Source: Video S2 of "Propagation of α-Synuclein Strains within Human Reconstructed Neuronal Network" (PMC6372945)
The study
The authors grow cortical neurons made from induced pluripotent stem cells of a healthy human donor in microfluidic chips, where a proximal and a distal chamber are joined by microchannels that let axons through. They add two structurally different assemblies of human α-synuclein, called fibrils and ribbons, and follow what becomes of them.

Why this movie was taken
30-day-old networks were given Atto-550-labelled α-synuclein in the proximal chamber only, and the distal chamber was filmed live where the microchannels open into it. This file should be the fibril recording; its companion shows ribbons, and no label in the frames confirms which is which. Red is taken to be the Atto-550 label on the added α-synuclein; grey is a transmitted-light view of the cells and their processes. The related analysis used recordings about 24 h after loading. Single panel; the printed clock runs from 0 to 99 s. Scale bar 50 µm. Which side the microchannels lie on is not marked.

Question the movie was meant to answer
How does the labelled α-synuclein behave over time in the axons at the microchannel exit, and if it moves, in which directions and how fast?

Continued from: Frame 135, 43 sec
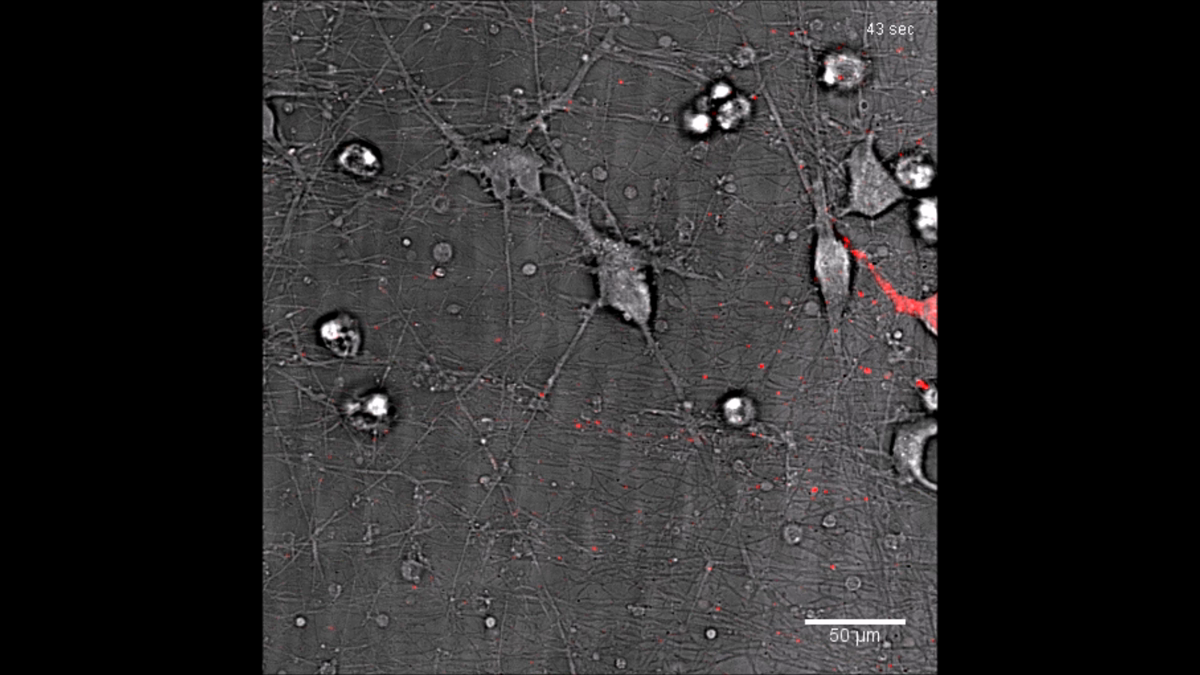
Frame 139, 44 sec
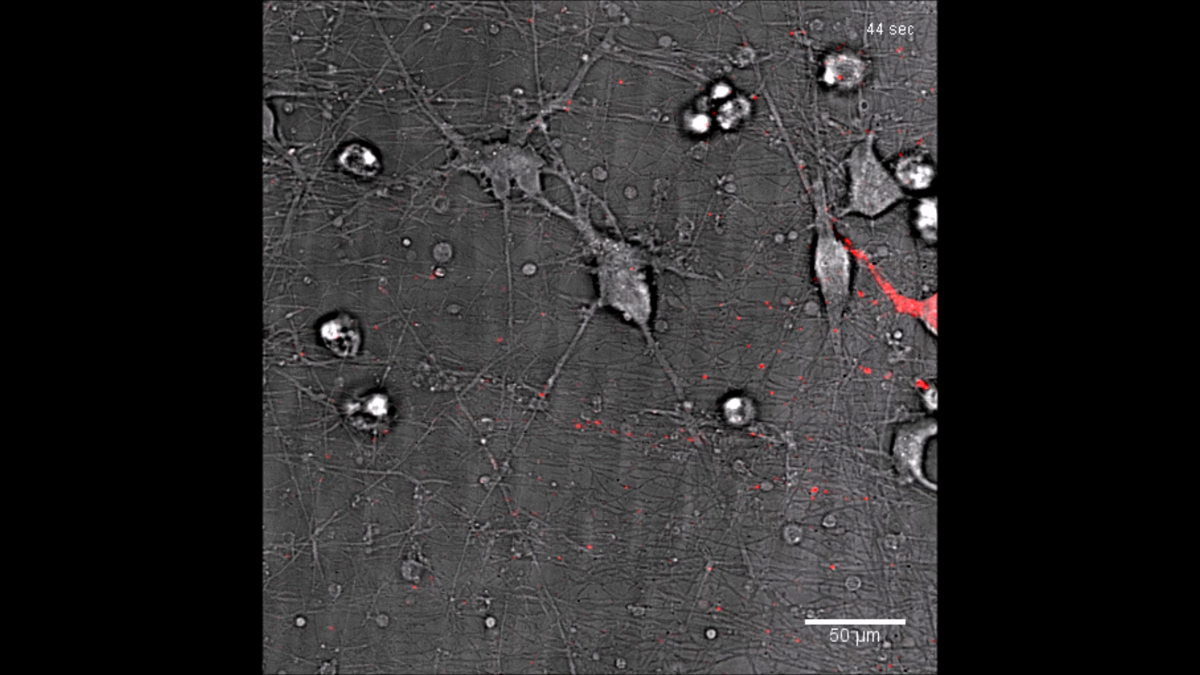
Axons still carry α-synuclein cargo both ways, and the fast counter-directional particle keeps its pace. Between the lower central neuron and the spindle-shaped neuron, the punctum followed since it left the central neuron's side travels about 10 µm toward the spindle neuron in two similar steps, while a neighbour stays put. Over about 1.3 s this is near 8 µm/s. In human stem-cell-derived axons, dynein moves retrogradely at 0.3–5.0 µm/s (PMC10896695), whereas APP carriers reach 2–10 µm/s (PMC5406469), so a lightly loaded organelle with several motors could move this fast, and kinesin is at least as plausible as dynein. A steady run along the neurites makes a loose particle unlikely, though the motor remains a guess.

The prevailing direction also stays active. The cargo lower in the cluster gains about 3 µm at its usual 2 µm/s or so, and the long-running cargo low in the mat gains 2–3 µm. Most other deposits, including those in the central bundle, remain parked.

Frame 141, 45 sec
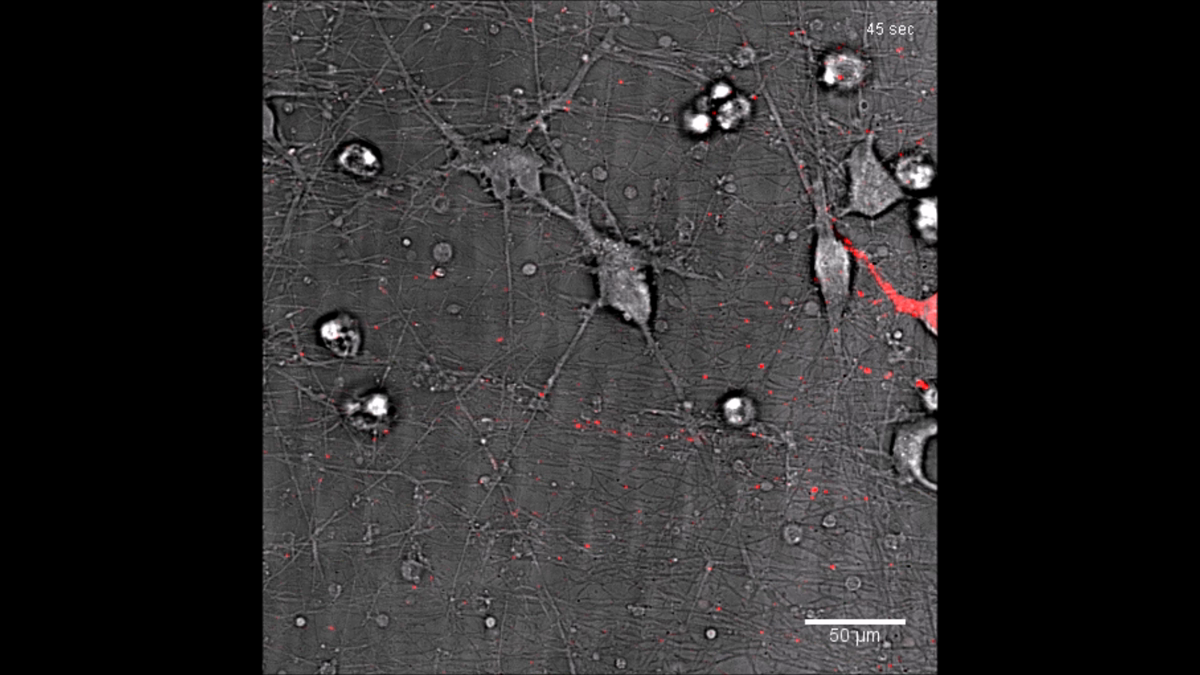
Axonal motors keep driving the fast counter-directional cargo between the lower central neuron and the spindle-shaped neuron. The bright punctum advances another 4 µm toward the spindle neuron, again along the parallel neurites. Another step of similar size and direction, at about 6 µm/s, extends a run already several seconds long, while the puncta around it barely move. A small vesicle meeting little drag, pulled by several motors, could move this fast.

Prevailing-direction traffic continues in this cluster: the cargo lower down gains about 1 µm, which in this step of about 0.65 s is still 1.5–2 µm/s. Near the lower edge of the mat, the fast prevailing-direction cargo also keeps moving, averaging about 4 µm/s over the last few seconds. Other deposits, including most in the central bundle, stay parked. The heavily loaded process keeps its label, with no progressive break-up.

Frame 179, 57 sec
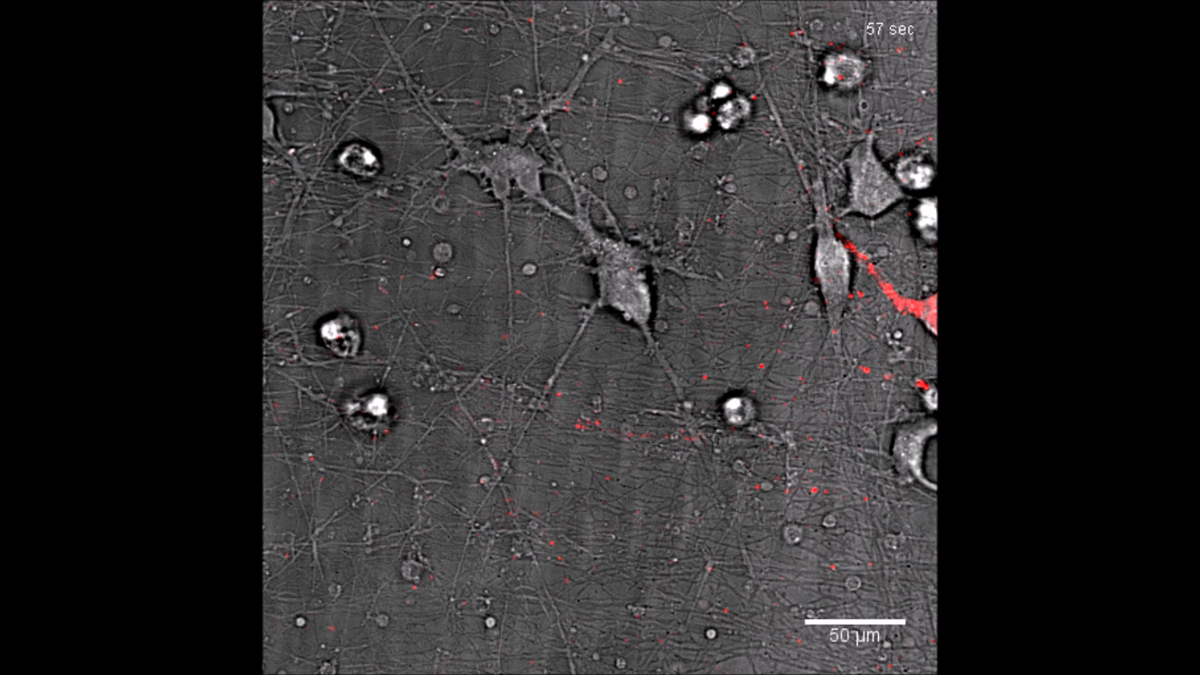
Axonal motors are now restarting cargo that had parked, so at least some stationary α-synuclein is in paused organelles rather than stuck outside. At the lower end of the lower central neuron's left process, one bright punctum that had run up to that spot earlier stays put until about 53 s, then moves roughly 8–10 µm in the counter direction by 57 s, near 2 µm/s. In the central bundle, another punctum creeps the same way past its neighbours.

The fast counter-directional cargo keeps running. It passes straight over a stationary punctum at the spindle neuron's lower end at about 51–52 s and stops some 13 µm beyond by 55–56 s. From beside the lower central neuron it has covered about 115 µm in 18 s, averaging 6 µm/s, so parked cargo need not block traffic.

Prevailing-direction traffic shows stop-and-go. Low in the mat, the long-running punctum covers about 12 µm by 51 s, nearly stops for some 4 s, then gains a few micrometres more, and the one deeper below the spindle neuron pauses from about 50 to 57 s. Near the lower edge, the faster prevailing-direction cargo runs 46 µm at 5 µm/s. Most bundle deposits hold position, and the heavily loaded process keeps its label.

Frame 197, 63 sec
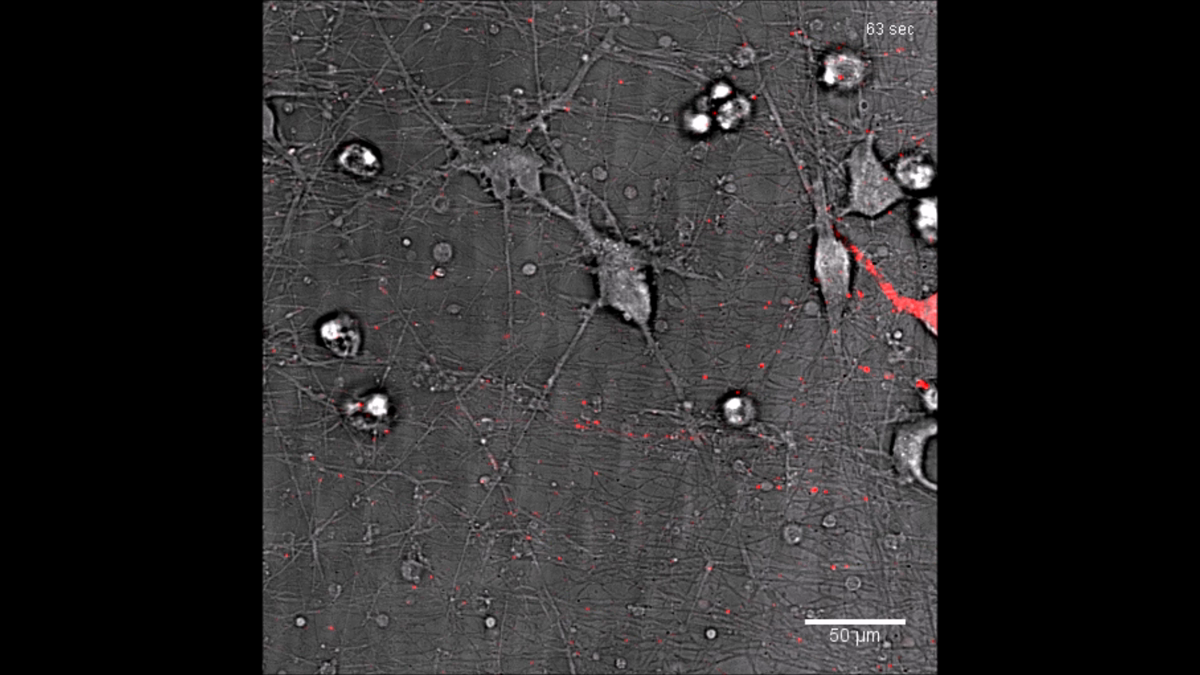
Axonal motors keep moving a minority of the α-synuclein cargo, mixing stop-and-go runs with fast ones. Low in the mat, below and left of the lower central neuron's left process, the long-running punctum covers about 12 µm in the prevailing direction, averaging near 2 µm/s, in uneven steps. The cargo that restarted by that process's lower end runs on counter for about 13 µm at 2.3 µm/s, which supports a paused organelle rather than a surface-stuck aggregate.

Fast counter cargo crosses elsewhere. On the far side of the mat, a bright punctum approaches the lower refractile cell at 7–8 µm/s, covering about 30 µm in 4 s. Along the upper edge of the mat, others run about 28–33 µm at 5–8 µm/s.

The punctum beside the refractile cell below the spindle-shaped neuron is the cargo that had paused near there: it resumes in the prevailing direction and covers about 8 µm, slowing as it passes the cell. It travels along a neurite, so it gives no sign of uptake by that probably dead cell. Beside the triangular neuron, another covers about 10 µm the same way.

One member of the pair left of the spindle neuron only jitters. Most bundle deposits stay parked, and the heavily loaded process retains its label, with only its narrow end fluctuating.

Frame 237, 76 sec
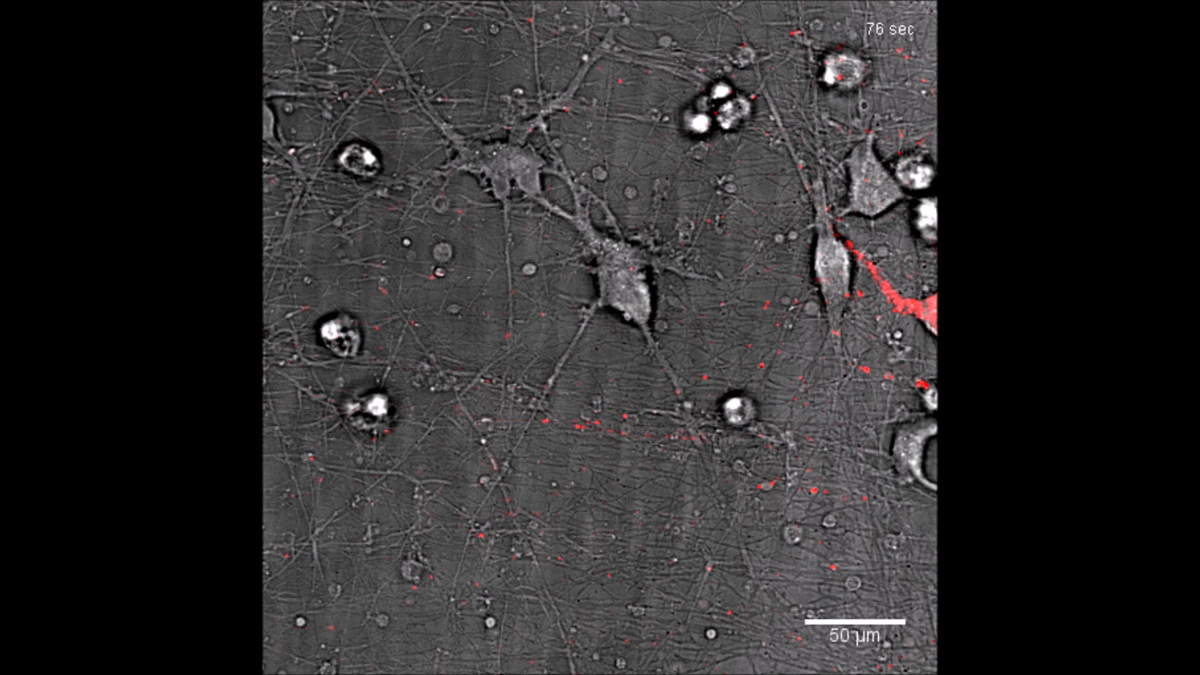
Axonal cargoes travel in opposite directions at very different speeds. A bright α-synuclein punctum coming from the far edge of the mat passes the lower refractile cell at about 63–65 s without stopping and runs some 90 µm in the counter direction by 76 s, closing on the central bundle. It holds about 7 µm/s throughout, faster than most dynein-driven transport but within the 2–10 µm/s reported for APP carriers (PMC5406469). So long and even a run along neurites makes passive sliding on the outside unlikely. Another counter cargo covers about 71 µm farther down at 5.5 µm/s, so the fast runs are not a single oddity.

Just above the bundle's parked puncta, the restarted cargo moves about 20 µm the same way at roughly 2 µm/s, then slows sharply at about 73 s. Low in the mat, the long-running one covers about 23 µm in the prevailing direction, averaging 1.8 µm/s. Within the bundle itself, puncta parked for most of a minute or more have set off in opposite directions and cross at about 66 s, so parking there is reversible too. Most bundle deposits stay parked, so bulk flow cannot explain these runs. The heavily loaded process keeps its label, its narrow end only fluctuating.

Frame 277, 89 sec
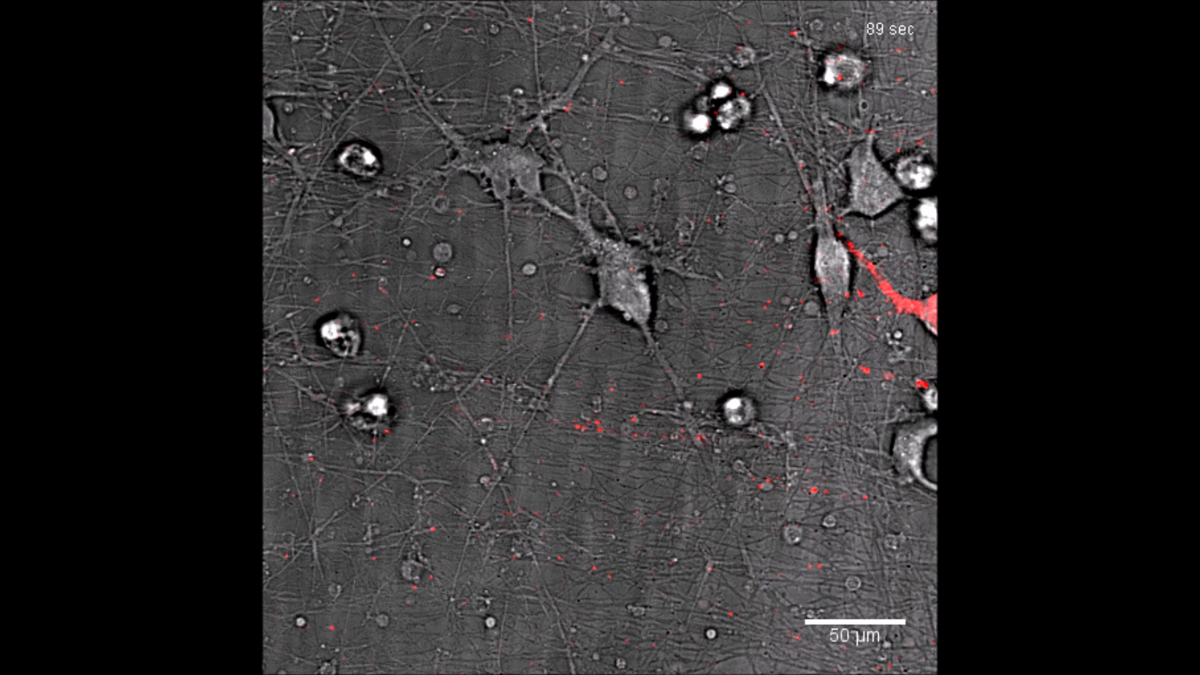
Axonal cargo now collects at a site where α-synuclein was already parked, so moving particles can help build such deposits. The fast counter-directional punctum covers another 25 µm or so, slides past the first bright deposits of the central bundle at about 79–80 s, and stops abruptly by 81 s about 10 µm beyond, between the parked puncta. It stays resolved there as a new member of the row, creeping only a micrometre or two by 89 s. A shared tether, a local obstacle or an axonal swelling could hold it; it remains separate, so nothing shows fusion. The slower cargo just above creeps only about 4 µm onward.

Motors keep pulling other cargo both ways. Above the bundle, a punctum advances about 18 µm in the prevailing direction from 80 to 89 s, averaging 2 µm/s. Low in the mat, the long-running one covers about 24 µm at 1.8 µm/s. In the counter direction, one left of the lower central neuron covers about 73 µm at 6 µm/s, another nearby about 49 µm at nearly 4 µm/s. At the spindle-shaped neuron's lower end, a cargo draws up to the deposit there. Most deposits stay parked, and the heavily loaded process keeps its label.

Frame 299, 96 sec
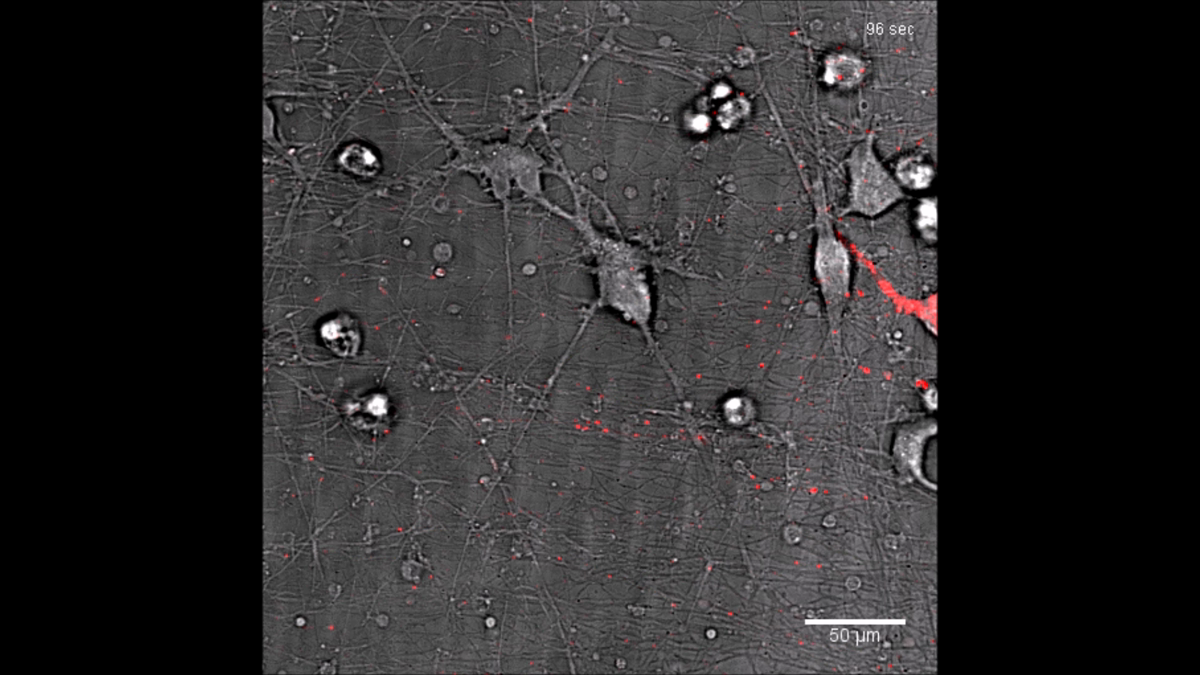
Axonal motors keep moving individual α-synuclein cargoes both ways beside parked ones. Low in the mat, the long-running punctum covers about 16 µm in the prevailing direction, averaging 2.2 µm/s with its faster phase near the end. Beside the spindle-shaped neuron's upper process, another advances about 13 µm the same way. Counter traffic includes a faint fast punctum running along the neurites past the refractile cell below the spindle neuron at 6–8 µm/s, and another left of and beneath the lower central neuron covering about 24 µm at 3.3 µm/s.

Below that refractile cell, one member of a close pair passes its stationary neighbour by about 92 s, then stays nearly put. They remain separate, probably on different tracks, so there is no fusion. At the spindle neuron's lower end, the cargo that had drawn up to the stationary deposit passes it and moves obliquely away, about 14 µm at 2 µm/s, so apparent aggregates can be overlapping cargoes.

The formerly fast punctum stays as a resolved member of the central-bundle row, creeping about 3 µm onward, which is consistent with capture there. The cargo just above jumps some 5 µm counter at about 93 s. Most bundle deposits remain parked, and the heavily loaded process retains its label.

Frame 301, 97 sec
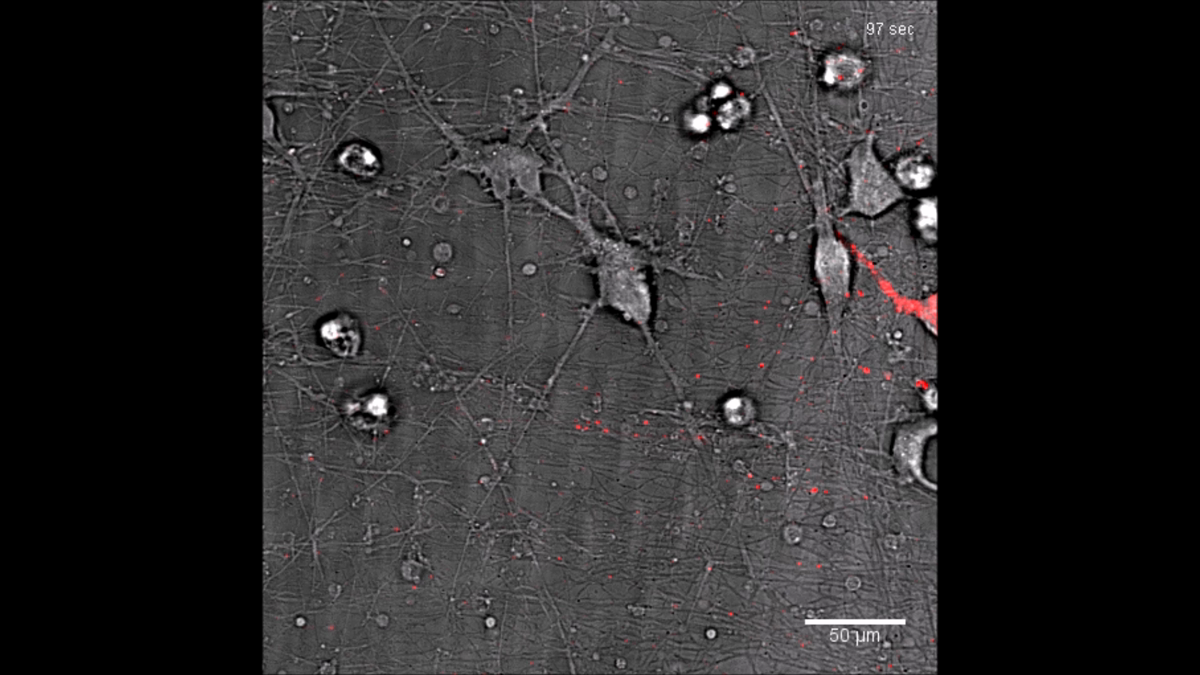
Axonal motors keep a few cargoes moving without a break while most others rest, and nothing new in kind happens in this step of about 0.65 s. The punctum beside the spindle-shaped neuron's upper process, already in motion, gains another 1.5–2 µm in the prevailing direction. Low in the mat, the long-running one shifts about 2 µm the same way. Both are consistent with fast microtubule transport at roughly 2–3 µm/s, though one short step gives little precision.

The cargo that passed the stationary deposit at the spindle neuron's lower end edges about 1.5 µm further obliquely, so its departure looks real rather than jitter. A punctum in the cluster to the left of that neuron creeps only about 0.5 µm, too little to call a run.

Counter-directional movement continues as well: the faint fast punctum that passed the refractile cell gains roughly 5 µm. The brightest puncta and most central-bundle deposits, including the newly stopped one, stay parked, which fits long pauses or capture, and the heavily loaded process retains its label.

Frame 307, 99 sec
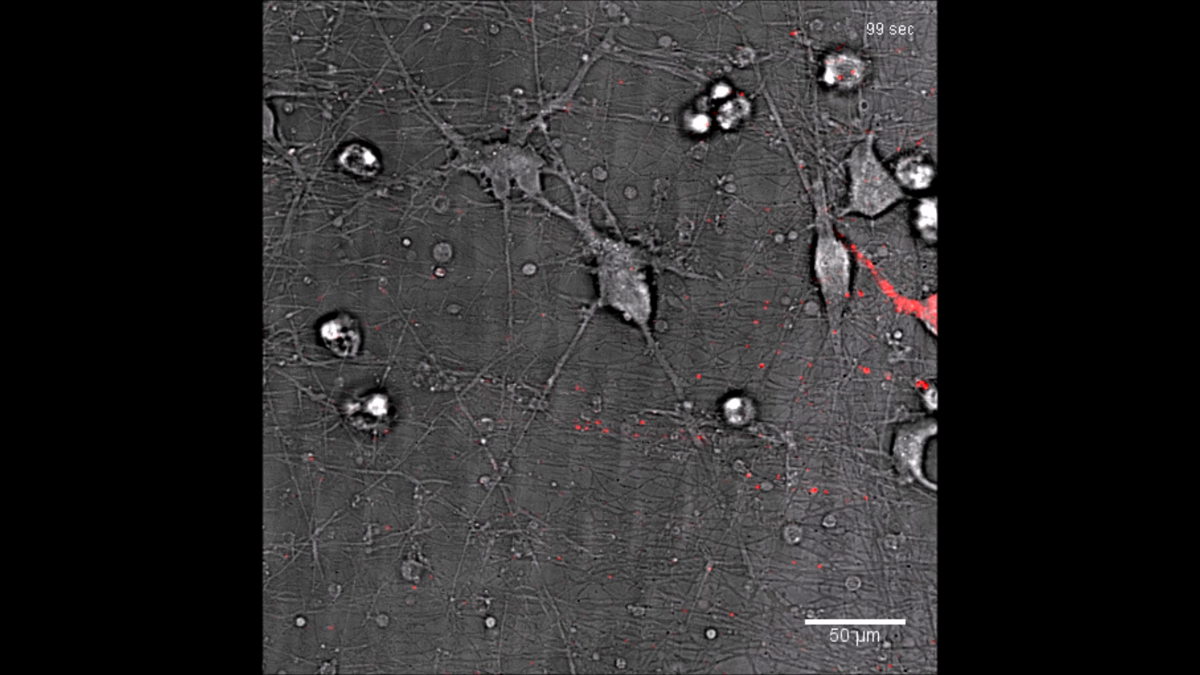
The axons end the recording as they began it, with motors pulling a few α-synuclein cargoes both ways while most stay put. Beside the spindle-shaped neuron's upper process, the moving punctum gains another 4 µm or so in the prevailing direction (about 2 µm/s). Low in the mat, the long-running one covers about 4–5 µm the same way, also near 2 µm/s; it has now crossed nearly 200 µm of the mat in one direction. Both continue runs already under way at ordinary fast microtubule transport speeds. The cargo that left the deposit at the spindle neuron's lower end moves 2–3 µm further obliquely, presumably along a differently oriented neurite.

Counter traffic persists: a punctum beside the lower central neuron gains about 7 µm at 3–4 µm/s, and one lower in the mat about 5 µm. Most central-bundle deposits stay parked or only jitter, and the heavily loaded process keeps its label. Without the channel side or axon polarity, neither direction can be assigned to kinesin or dynein, and the carrying compartment remains unlabelled.

